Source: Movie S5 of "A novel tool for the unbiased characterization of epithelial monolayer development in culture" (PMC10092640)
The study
The authors grow MDCK (dog kidney epithelial) cells on collagen-coated slides and study how dissociated cells arrange themselves in three dimensions, using fixed samples, live imaging and an image-analysis tool that classifies layer architecture.

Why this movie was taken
It is the high plating density condition (600K cells) of a pair of live recordings that differ in the number of cells seeded. Cells were stained with the membrane dye CellMask Orange immediately after seeding and imaged by confocal microscopy; here signal appears dark on a light background. Z-stacks (1 µm spacing) were taken every 10 min; the movie plays at 10 frames per second. No clock is printed, so the exact delay between seeding and the first frame is not known. The single panel appears to be a side (XZ) view with the slide at the bottom, though the caption does not say so. The black bar at top right is probably a scale bar; its length is not stated. The movie number is taken from the file's caption and file order.

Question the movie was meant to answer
How do cells seeded at high density behave and arrange themselves relative to the substrate and to each other over the hours after plating?

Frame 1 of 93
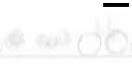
These are MDCK kidney epithelial cells just dissociated from their neighbours, so each has lost most of its cell–cell junctions and must rebuild an epithelium from scratch. In this line, integrins are known to grip collagen, actin-driven protrusion flattens the cell onto it, and E-cadherin joins cells that touch; cortical tension opposes spreading and keeps unattached cells round. As the layer fills, crowding limits each cell's footprint, and cells become taller and polarise, with the apical surface facing the medium. Seeding many cells tests whether they all find room on the collagen or some settle on top of others first.

At this moment the cells are at the earliest stage of attachment. CellMask outlines the plasma membrane of two nearly spherical cells, whose unstained interiors suggest the dye has barely been internalised. One meets the slide along a short flattened base, probably an initial adhesion, while its neighbour is still rounder underneath, with little visible contact. A narrow gap separates them, so no lateral junction has formed in this slice. The fainter, diffuse cells farther along are centred higher above the slide than these two, so they have probably not landed, or rest on cells outside this plane; a cut near the edge of a larger cell could also look raised. Very faint membrane already hangs above the gap between the large cells, so off-substrate cells may be present from the start.

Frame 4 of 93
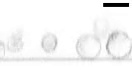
Over these 30 minutes the cells are gaining a foothold on collagen but have barely begun to spread. The rounder of the two large cells has closed the gap beneath it and now meets the slide through a short patch of dense CellMask signal, probably basal membrane pressed or folded against the collagen where integrins are engaging. Its neighbour keeps a narrow base and stays nearly spherical, so cortical tension still seems to outweigh adhesion and protrusion. The two remain separated, with no lateral junction in this plane.

The smaller cell in the open stretch of slide has become a sharper profile, yet still appears off the collagen. Other outlines beside it came and went within 10 to 20 minutes, consistent with loosely held cells shifting through the slice.

The faint membrane above the gap between the large cells has resolved into a rounded outline, probably another cell resting on their shoulders, so crowding may already be placing cells off the substrate.

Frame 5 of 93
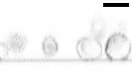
The large cell that gripped the collagen most recently is now starting to spread. In 10 minutes its short, dense patch of basal membrane has become a broader footing, with CellMask signal concentrated at the two margins and weaker between them. This suggests that the contact zone is expanding outward. Actin-driven protrusion is probably pushing membrane out at the edge, where new integrin adhesions form, while folds held in the rounded cell supply the extra surface. A slight shift of the cell through the slice could contribute, but both margins meet the slide. Its upper body remains domed, so cortical tension still dominates there.

The other large cell's base looks only modestly flatter, and the gap between the pair persists. The faint cell above them also remains, now appearing to rest against this neighbour's shoulder, which supports the idea of off-substrate settling. The small cell still shows no footing on collagen in this plane, so attachment is proceeding unevenly.

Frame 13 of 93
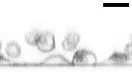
Spreading has now become the dominant behaviour, and the cells' fates are splitting by whether they reach collagen. The large cells went first: within about 20 to 30 minutes their footings widened to nearly the full breadth of their bodies, giving upright sides, and they then lowered with little gain in overall width, one into a clear dome and the other into a lower, textured profile. The small cell that lacked a footing touched down on a narrow base, formed an arch within about 20 minutes, then flattened to a low dome roughly twice its original width. Once adhesions engage, protrusion probably outruns cortical tension quickly, with the cell's own volume redistributed sideways.

The small cell's margin now meets the base of the dome-shaped cell at a dense CellMask spot, a possible first cell–cell contact, though overlapping membranes would look the same. On the dome's far side, the other large cell extended a thin foot toward it, but this contact faded as the gap reopened, through retraction or movement out of the slice.

Cells above the attached ones stay round. One rested on the small cell as it attached and did not flatten, consistent with cell surfaces supporting spreading less well than collagen.

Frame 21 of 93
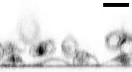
The cells kept off the collagen are now organising through contact with one another, so the layer is building upward while attached cells spread slowly. The suspended pair above the low dome has sunk toward it, and an intense CellMask spot has developed where the two meet and persisted for about an hour. Apposed membranes, possibly held by E-cadherin, would concentrate dye there, but a patch this thick could also include internalised membrane or a contact cut obliquely. Their neighbour has descended onto the shoulder of the dome-shaped cell, and rounded cells now sit above attached ones at both edges, with a faint outline forming a higher tier.

Below, the low dome has flattened further with little gain in width, while the dome-shaped cell's free side has become a shallower slope, consistent with protrusion over open collagen. Its interior signal may reflect dye endocytosis. The dense basal spot between these two has faded, weakening my earlier suggestion of a junction there.

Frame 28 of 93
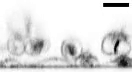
The suspended cells are now building cell–cell adhesion faster than they gain access to collagen. In the pair above the attached cell at the far side, the dense, oblique membrane patch straightened into a sharp interface within about 40 minutes and has persisted since. The two cells now form a compact doublet with a nearly continuous outer contour. In other cells, cadherin engagement lowers tension at a forming contact, partly by quieting the local actomyosin cortex, which lets the contact expand (PMC3722483); that is probably the process here. The interface is much stronger than two apposed membranes would suggest, so folded or trapped membrane may add to it.

The lone rounded cell has settled into the notch between the low dome and the dome-shaped cell, still round. It gained a persistent central CellMask patch, either endocytosed dye or a contact with a neighbour outside this plane. The other suspended pair's spot broadened and weakened, making a compact junction there less likely. A rounded cell now abuts that pair, while attached cells below remain low.

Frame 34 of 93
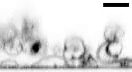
Some cells that had been riding on others now seem to be working their way down toward the collagen, so an upper position may not be a fixed fate. The lone rounded cell has lengthened through its notch, and its side membranes now run nearly to the slide while the dome-shaped cell beside it has narrowed. It is probably inserting between the attached cells as its integrins find collagen, although the membrane line crossing its lower part could instead mark a separate cell beneath it.

In the doublet, the inner cell has lost its rounded underside and extended down almost to the slide. Its partner stays round, and their interface has curved around it, consistent with a more tense partner indenting a softer, spreading cell. Another cell has settled on top, with dense CellMask signal at the contact, so stacking continues.

The other suspended pair's patch has condensed again, away from the thin border with the neighbouring cell. Its earlier weakening was therefore poor evidence against a junction; internalised membrane remains possible.

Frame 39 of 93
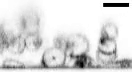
The low-dome cell has reversed its spreading and rounded up while staying on the collagen. It kept its low profile at first, then over about 30 minutes drew in its outer margin and rose into a near-sphere, leaving dense CellMask signal at the retracted edge, probably folded membrane or retraction fibres. Mitotic rounding fits this speed, with cortical tension and pressure rising as adhesions weaken, but no division is visible; detachment or squeezing by neighbours could look similar.

In the doublet, the inner cell now lies beneath its partner. Their interface has swung from upright to nearly horizontal, making a three-tier column with the cell above. The lower cell probably gained collagen by slipping under its tenser partner, which remains off the slide.

The lone rounded cell has shifted onto the dome-shaped cell, its underside closed by membrane above a separate small profile, so my earlier reading of insertion to the collagen was probably wrong. The suspended pair's patch has steadily faded, through dispersal or movement out of plane.

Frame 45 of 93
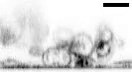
The rounded cell on the collagen now looks more likely to be in mitosis. It stayed round for about 50 minutes as its side membranes became more distinct, then in the last 10 minutes widened by roughly a fifth while its top flattened slightly. Such a pause followed by abrupt lengthening fits metaphase giving way to anaphase, when the spindle elongates and the cortex relaxes at the poles. No cleavage furrow is visible, though, and renewed spreading or drift through the slice could also widen it.

The column has leaned toward the lone rounded cell, closing the gap so that their membranes now abut, probably the start of a lateral contact between off-substrate cells. The interface beneath its middle cell has weakened and that cell's profile has shrunk, so the doublet may be rotating out of plane rather than losing adhesion. Its upper contact briefly broadened, then became patchy again.

The suspended pair has largely faded, but nothing shows it reaching collagen. Basal CellMask signal now extends along the open slide toward the rounded cell, possibly a thin spreading margin.

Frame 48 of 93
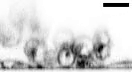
The rounded cell has divided, confirming the mitotic reading. Within 10 minutes of its lengthening, an upright membrane partition separated two similar cells, both resting on the collagen. An actomyosin ring probably drove this cleavage, with its constriction falling between imaging times. The division axis lay along the slide, so both daughters initially kept access to collagen and the division added a cell to the attached layer rather than an upper tier. Each daughter also carries internal CellMask signal, consistent with endocytosed dye shared at division.

The partition then shortened and its signal concentrated lower down, before the outer daughter lost its outline. The inner daughter remains round with a sharp membrane and its internal patch. Its sister may have moved out of the slice, so lost adhesion between them cannot be assumed.

A suspended profile has reappeared beside them and lengthened toward the slide, with a dense central membrane streak, but no clear footing. The column and its strong contact persist.

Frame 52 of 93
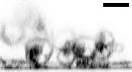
The suspended cell nearest the division site has now moved down to the attached layer. Over 40 minutes its outline widened and sharpened, and its lower end closed onto a dense basal CellMask spot. It may be gripping collagen there, or still be resting on a thin attached cell. Its body stays tall and domed, so any spreading has barely begun.

Inside one continuous contour, the central streak thickened into a large patch, shifted away from a clear oval, then began to break up. That suggests a single cell with endocytosed dye gathered beside an unstained nucleus, although a tilted contact between two cells could look similar. Whether this cell belonged to the earlier suspended pair is uncertain, because that pair faded before this profile appeared.

The faint profile beside the inner daughter has cleared, leaving a gap. A suspended cell with dense CellMask signal now bears on the top of that daughter, so the newly divided cell is itself being covered. Beneath the column, textured membrane has filled the space down to the slide within about 20 minutes, probably an attached cell extending underneath or the column's lower cell reaching collagen. The lone rounded cell remains cupped above its neighbours, so upper cells are still not all finding substrate.

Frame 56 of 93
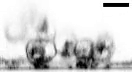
The cells that have descended are tightening contacts with neighbours more than they are spreading on collagen. The large cell beside the division site has grown rounder, its far flank now overhanging a narrow footing, while the basal CellMask spot thickened into a mound. That makes firm spreading unlikely; it probably sits on folded basal membrane or a thin attached cell. Its side membrane now runs into the contour of the cell above, with a neck between them, consistent with a strengthening contact that keeps this stack two cells high.

The lone rounded cell has narrowed and gained steep membranes on both flanks, the densest against the column. Lateral adhesion and crowding are probably squaring it up, although it still rests above dense, textured membrane on the slide. The column's top cell has lost its crisp outline, by sinking or leaving the plane. The inner daughter's round contour also faded within about 20 minutes, leaving diffuse signal that could mean flattening or drift.

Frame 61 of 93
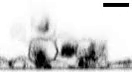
The attached and descended cells are compacting into a more even layer, with lateral contacts squaring their outlines. Over 50 minutes the column's outer flank drew inward and became nearly upright down to the slide, its rounded bulge and clear oval disappearing, while its top settled level with the lone rounded cell. Adhesion and shared tension along their persistent dense border probably drive this, although drift through the slice could also narrow the column.

The large cell has become more polygonal. Its internal CellMask patch merged with the basal mound within about 10 to 20 minutes and stayed there, so the mound probably includes internalised membrane within the cell, not just folded basal membrane as I suggested. Beside it, a suspended profile above a pale attached cell darkened steadily, consistent with gathered endocytic membrane or an obliquely cut contact. The pale attached cell lies where the inner daughter rested, so it may be that daughter flattened beneath its new neighbour, though its outline was lost in between.

On the far side of the large cell, away from the division site, a low, clear-centred dome has become distinct on the collagen, where low attached membrane was already present. The cell above the large one remains unincorporated.

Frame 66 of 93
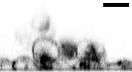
The upper cells are now packing laterally against one another, closing the space between the two stacks. The large cell's angular flank first met the suspended neighbour at a point, then over the last 20 minutes the contact broadened and the cell narrowed and became more evenly rounded. Adhesion probably enlarges this contact, although the membrane there blurs rather than sharpening, so a mature junction is not established. The large cell's outer flank now drops more steeply and its CellMask mound sits lower, perhaps because the cell is settling or internalised membrane is moving basally.

The suspended neighbour's dense patch has dispersed into a broader, paler body with a rounded underside. It remains cupped by the pale attached cell, without visible access to collagen. Endocytic membrane may have spread out, but a changing slice through the cell could do the same.

The column's outer flank has rounded and its clear oval has returned, so the squaring I described was not stable. The cell above the large one is still unincorporated, while the low cells remain on collagen.

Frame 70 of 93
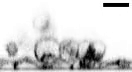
The attached cells are spreading beneath the upper cells, separating the layer more clearly into a low tier on collagen and a rounded tier above it. Within 10 minutes, the low dome outside the large cell lost its inner wall and broadened into a shallow arch reaching the large cell's base, and it has stayed wide. Protrusion is probably extending its margin into the space under the overhang, although a changing slice could contribute.

The large cell's flank now curves inward above this margin, arguing against the settling I suggested earlier. Its CellMask mound has also opened into a paler dome with a dense arched rim, more like a separate attached cell beneath it than purely internalised membrane.

The suspended neighbour's signal has kept dispersing, revealing borders on both sides, so side-to-side contact persists without clear collagen access. The column's rounded profiles still flank a dense wedge of membrane. A small rounded profile above the low cells came, vanished and returned, consistent with a loosely held cell drifting through the slice.

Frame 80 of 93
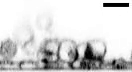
The upper cells are now joining side to side into a row of their own, still resting on the low tier. The large cell and its suspended neighbour straightened their border into a dense, upright interface within about 30 minutes, and it has persisted while their free tops levelled off. E-cadherin adhesion probably widened this contact and lowered tension along it, strengthening the junction I had called unestablished. The large cell also drew in its outer flank, now blurred, perhaps partly by turning through the slice.

Its CellMask mound rose into a band, and a rounded underside became visible below it. This weakens my reading of a separate attached cell there; internalised membrane or an internal cell–cell border fits better, with a dense basal spot left behind.

Beneath, the attached cell's arch flattened into a thin, level-topped profile, and its outer border shifted toward the large cell, consistent with attached neighbours adjusting their footprints. The column's wedge persists, and no upper cell clearly reaches collagen.

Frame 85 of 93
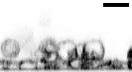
The upper tier is remodelling its contacts while staying off the collagen. In the column, the dense wedge held for about 10 minutes, then lost roughly half its bulk over the next 40, leaving a narrow upright membrane with patchy CellMask signal low inside the outer cell. Thus much of the wedge was probably endocytosed or folded membrane gathered beside a lateral border and now dispersing, although a contact turning from oblique to edge-on could look similar. As it thinned, the lone rounded cell's profile between the wedge and the suspended neighbour narrowed by about a third, either squeezed by the cells on both sides or leaving the plane. The outer cell's free surface has rounded, so cortical tension still shapes it.

The junction between the large cell and its suspended neighbour has blurred and their tops have domed apart, so the levelling I described was not stable; they still touch. Within the large cell's outline, a clear round profile has become distinct beneath the dense band, possibly a vacuole or a second cell.

Below, the low cells remain flat, and the small dome outside the column has lowered. Beyond the stacks, a sharply round cell still perches above the attached tier without spreading.

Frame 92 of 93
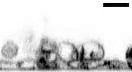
The two-tier arrangement persists at about 15 hours of recording, and the upper cells now look more clearly shut off from the collagen. Over these 70 minutes the column's outer cell gained a distinct, nearly flat underside above a long, pale attached cell, and the suspended neighbour of the large cell became an almost closed oval. The internal signal in that neighbour has drawn back from its body toward its border with the column, consistent with continued redistribution of endocytosed membrane. Between the two, the lone rounded cell is now only a narrow strip bounded by two dense membranes, so it has either been squeezed up by its neighbours or mostly left this plane; it did not visibly enter the attached layer. Low cells probably keep their integrin-anchored footprints, while lateral adhesion and cortical tension hold the upper cells as rounded neighbours.

In the large-cell stack, the clear profile beneath the dense band persisted, still either a vacuole or a second cell. In the last 10 minutes the basal CellMask spot expanded and the outer flank reached farther down, perhaps an attempt at spreading, though a changed slice could explain it.

The isolated round cell alternated between a full ring and a smaller, evenly stained disc, so it is probably rocking through the slice, loosely held, rather than changing volume.

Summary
Dissociated MDCK cells rebuild an epithelium by balancing integrin grip on collagen and cell–cell adhesion against cortical tension, which keeps unattached cells round. At the start, nearly spherical cells sat on the slide, with fainter cells already above it. By about 40 minutes one was broadening its base, and by 2 hours a newly landed cell had flattened into a low dome. By about 3 hours 20 minutes, rounded cells sat above attached ones, and some pairs built dense membrane contacts. The low-dome cell rounded up by about 6 hours 20 minutes and divided along the slide at about 7 hours 30 minutes, initially leaving both daughters on collagen. Upper cells then shifted, descended partway and joined sideways, with contacts that sharpened and blurred repeatedly. From about 11 hours, low cells visibly extended beneath them, and after about 13 hours one upper cell's profile narrowed to a strip between its neighbours. At about 15 hours, pale, low attached cells still lay under rounded upper cells. Lateral adhesion probably held that upper row together. No uniform, single-height epithelium formed in this plane.

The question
The movie answers much of it. At high density, cells that reach collagen flatten, whereas several that settle on others stay rounded, adhere to neighbours and form a second tier. Frames 13 and 21 show this split, frame 48 shows cells stacked around the division site, and frames 66, 80 and 92 show the tier persisting. Upper cells are not static, but none clearly completed insertion into the attached layer. Frames 34 and 52 suggested descent, which later frames left unsupported or uncertain. This is one slice, so cells crossing it can mimic movement, and contact with collagen may lie outside it. The companion lower-density recording (Movie S4) differs: a rounded cell rode above the attached cells for hours, then came down between them over roughly an hour at about 8 to 9 hours, and by about 11 hours the layer was nearly one cell high. In Movie S6 a landed clump also flattened into a low layer. So upper cells can be incorporated when there is room, and the comparison fits density prolonging the stacking; with one field of each, it does not prove it. Related work describes MDCK cells as favouring substrate over cell–cell contacts and layer formation as a competition between the two adhesions (PMC11008847).

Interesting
First, an attached cell divided along the slide despite its crowded neighbours (frames 39–48). Division may add cells to the basal layer rather than the upper tier. A pale, low cell later occupied the inner daughter's place beneath a suspended cell, but its identity is unproven. The division is well supported, but one event says nothing about frequency. Labelling nuclei and spindles and tracking daughters in 3D at both densities would test this.

Second, dense CellMask patches formed near contacts or inside cells, then dispersed (frames 21, 61 and 85). They could be endocytosed membrane, perhaps destined for a new apical surface, or folded contacts. I am moderately confident that some is internal. Rab11, podocalyxin and E-cadherin reporters, with dye washout, would distinguish these.

Third, a clear, round profile persisted within the large cell's outline (frames 85–92). It could be a vacuole, an early lumen, an overlapping neighbour, or a cell engulfed by entosis, which is typically triggered by loss of matrix adhesion (PMC5505699). My confidence in any one is low. Mixing cells with two cytoplasmic colours, adding nuclear and LAMP1 labels, and inhibiting ROCK would help.

